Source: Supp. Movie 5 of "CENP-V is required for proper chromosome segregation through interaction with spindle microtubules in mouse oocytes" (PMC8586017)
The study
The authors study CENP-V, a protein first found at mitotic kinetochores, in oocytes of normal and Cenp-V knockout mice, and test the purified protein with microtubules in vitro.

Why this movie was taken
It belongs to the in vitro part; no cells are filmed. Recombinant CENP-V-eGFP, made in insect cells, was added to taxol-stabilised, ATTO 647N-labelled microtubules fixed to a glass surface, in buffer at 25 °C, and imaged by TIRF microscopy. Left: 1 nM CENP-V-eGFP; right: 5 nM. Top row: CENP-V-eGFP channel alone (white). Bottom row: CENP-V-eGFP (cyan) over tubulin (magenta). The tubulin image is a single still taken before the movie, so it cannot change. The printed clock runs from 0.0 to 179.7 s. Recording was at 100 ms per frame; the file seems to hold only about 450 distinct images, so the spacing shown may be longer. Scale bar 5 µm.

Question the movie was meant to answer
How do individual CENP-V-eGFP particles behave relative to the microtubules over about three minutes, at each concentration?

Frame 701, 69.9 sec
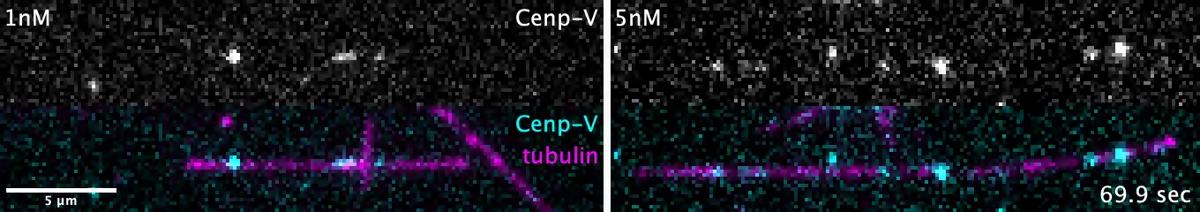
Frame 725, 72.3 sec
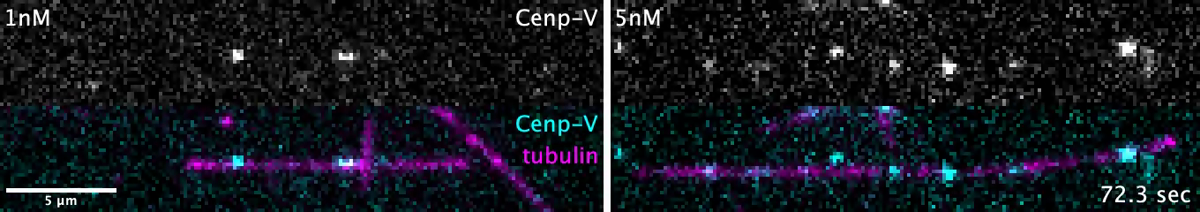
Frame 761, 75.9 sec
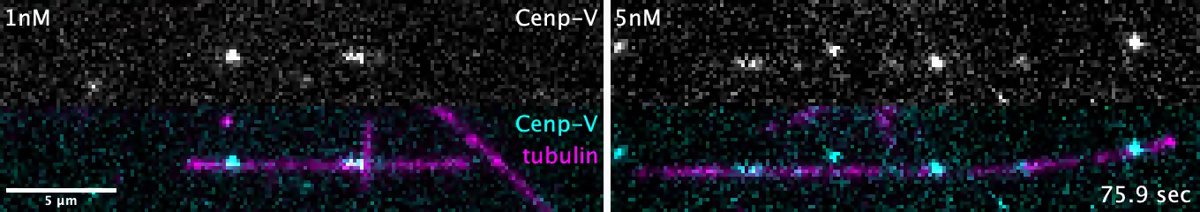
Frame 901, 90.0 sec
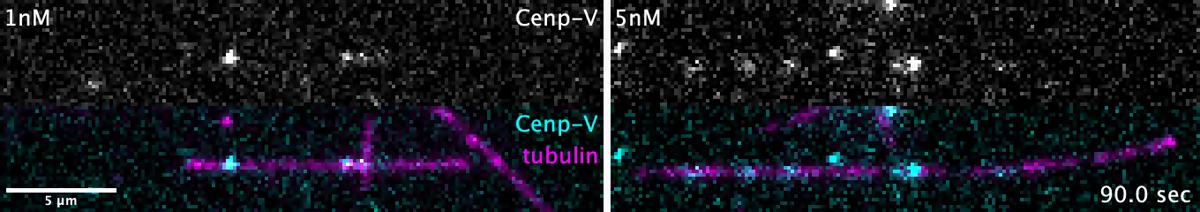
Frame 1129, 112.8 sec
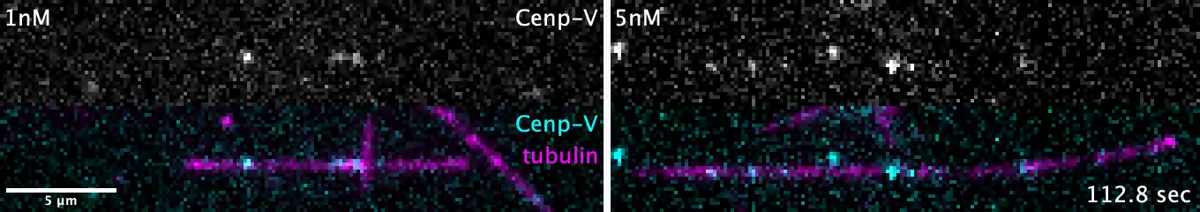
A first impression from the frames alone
Outer lattice empties within about 9 s and its last few micrometres are hardly revisited. Seen: for over a minute CENP-V worked this region up to the tip. Then three particles vanished one after another (about 69, 71.7 and 77.7 s). Later a faint particle ran more than 3 µm tipward but turned back several micrometres short of the drawn tip (97.5-105.3 s). Only a sub-second visitor was noted on the outer lattice, at 130.2 s. Inference: this could be three independent detachment or bleaching events followed by sparse rebinding. Because tubulin is a single still, the end segment could also have lifted out of the evanescent field, broken off or shortened, so the faint particle may have turned at a new end. The 130.2 s visit argues against complete loss if it lay in that segment. None of the notes tests whether the filament is still there.

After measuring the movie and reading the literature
Particles leave a microtubule end; few replace them
On one microtubule, three of three bright CENP-V particles near the end vanished one by one within about nine seconds and that end then stayed almost empty; rare landing explains the emptiness without the microtubule having gone, but not why the three losses came so close together.

Two things stand in the way of a firm cause. There is no tubulin image after the start, so whether the lattice stayed cannot be tested directly; and everything here comes from one microtubule.

What is seen is clear. Along the 5 nM filament, two bright particles worked the last three micrometres for over a minute while a third crept outward. All three then disappeared: one was gone at 69.0 s, the next at 71.7 s and the brightest at 77.7 s, each between consecutive 0.3 s samples. Outer signal fell to zero within error, save for one visitor at 130.2-130.5 s on the drawn axis.

The second loss could have been a merger, but the remaining spot did not brighten, whereas overlapping particles measurably do. 

Detachment fits better than bleaching for the brightest particle, which carried four to five times the signal of a faint one; for the other two, at two to two-and-a-half times, the argument is weaker. The authors' own bleaching traces descend in steps.

Loss of the whole segment cannot explain the first two disappearances, because the brightest particle went on diffusing along the same axis, out to 24.6 µm, until 77.4 s. It could still explain the last one. The visitor suggests that lattice remained, but it is one event in two frames, and stray spots occur off the lattice too.

The later emptiness needs no cause. Lasting landings are rare; assuming two to eight on the rest of the filament in three minutes, the chance of none on this stretch is 0.52-0.85. None was detected there earlier either. The faint particle's turn at 21.5 µm needs neither a new end nor a barrier: free diffusion keeps it below 22 µm in about half of simulations.

The timing is the part that counts against plain independent detachment. On re-checking, no other bright particle in either chamber was lost abruptly: the other two flagged events were tracking errors. Three of three losses in one place within 8.7 s would be unlikely by chance (about 0.007 for time, 0.002-0.008 for place), though the site was picked after the fact. A shared local cause is therefore possible and untested.

The paper already says particles stay attached with only a few associations or dissociations. This is a local example of that, with an unexplained cluster. A tubulin image after the movie, and more filaments, would settle it.

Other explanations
1. A shared local cause, such as loosely held or damaged lattice making particles leave sooner (about 15%). For: the clustering, and faster motion there (D about 0.064 µm²/s against about 0.010 for two bright inner particles). Against: no sideways swing beyond 1.2 px against 0.9-1.0; the D values lie within the spread the authors plot; one filament.
2. Tip lifted, broke or shortened (about 15%). For: tubulin is a single still; the visitor is about as bright as the last particle lost. Against: cannot explain losses 1 and 2; visitor on axis. It remains open for loss 3, and for the later emptiness if the visitor was a stray aggregate; brief off-lattice spots do occur.
3. Bleaching (about 10%). For: background and faint particles dim; losses 1 and 2 may carry only about two to three labels if faint particles are single labels, which was not calibrated. Against: single-step loss, above all for loss 3.
4. Merger, for loss 2 only (about 20% for that event; not exclusive). For: spots 0.9 µm apart, touching at 70.5 s, and saturated pixels blunt sums. Against: no gain, and a 0.9 µm jump against an rms step of about 0.14.
5. A barrier at 22.5-23 µm (about 10%, not exclusive). For: no detections there in 0-69 s. Against: free diffusion gives the inner particle a 0.94-0.96 and one outer particle a 0.36-0.46 chance of not crossing, so no barrier is needed.
6. Focus or stage drift: excluded; other particles stayed bright and in place.

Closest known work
PMC8586017 (opened, the nearest): same protein, assay and movie; reports few associations and dissociations, and multimers. Left as new: only the local detail that 3 bright particles left one microtubule end within 9 s. 
PMC3521757 (opened): GFP-spastin and katanin diffuse on microtubules, with landing and dwell counted from kymographs; different proteins, much faster landing (24 and 16 per 10 µm per min at 10 nM). 
PMC5576077 (not opened; abstract opening only): lattice defects affect binding and movement of microtubule proteins; a lead for rival 1, not evidence. 
Searches found nothing closer.

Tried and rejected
Merger at 71.7 s: suspected from the kymograph, not favoured after the overlap control. Censored Gaussian fit: unstable for close spots, not relied on. Landing finders: one too strict and a gentler one dominated by re-detections; both miss the track starting near 70 s, so a range of 2-8 was assumed. Abrupt-loss detector: 2 of its 4 flags were linking errors and it missed 1 of the 3 losses; my first report wrongly counted the 3.6 s flag as a real loss. Barrier near 22.7 µm: not needed once free diffusion was simulated. Tubulin gap as turning point: does not match the CENP-V minimum. Weak late outer detections: no better than off-axis noise.

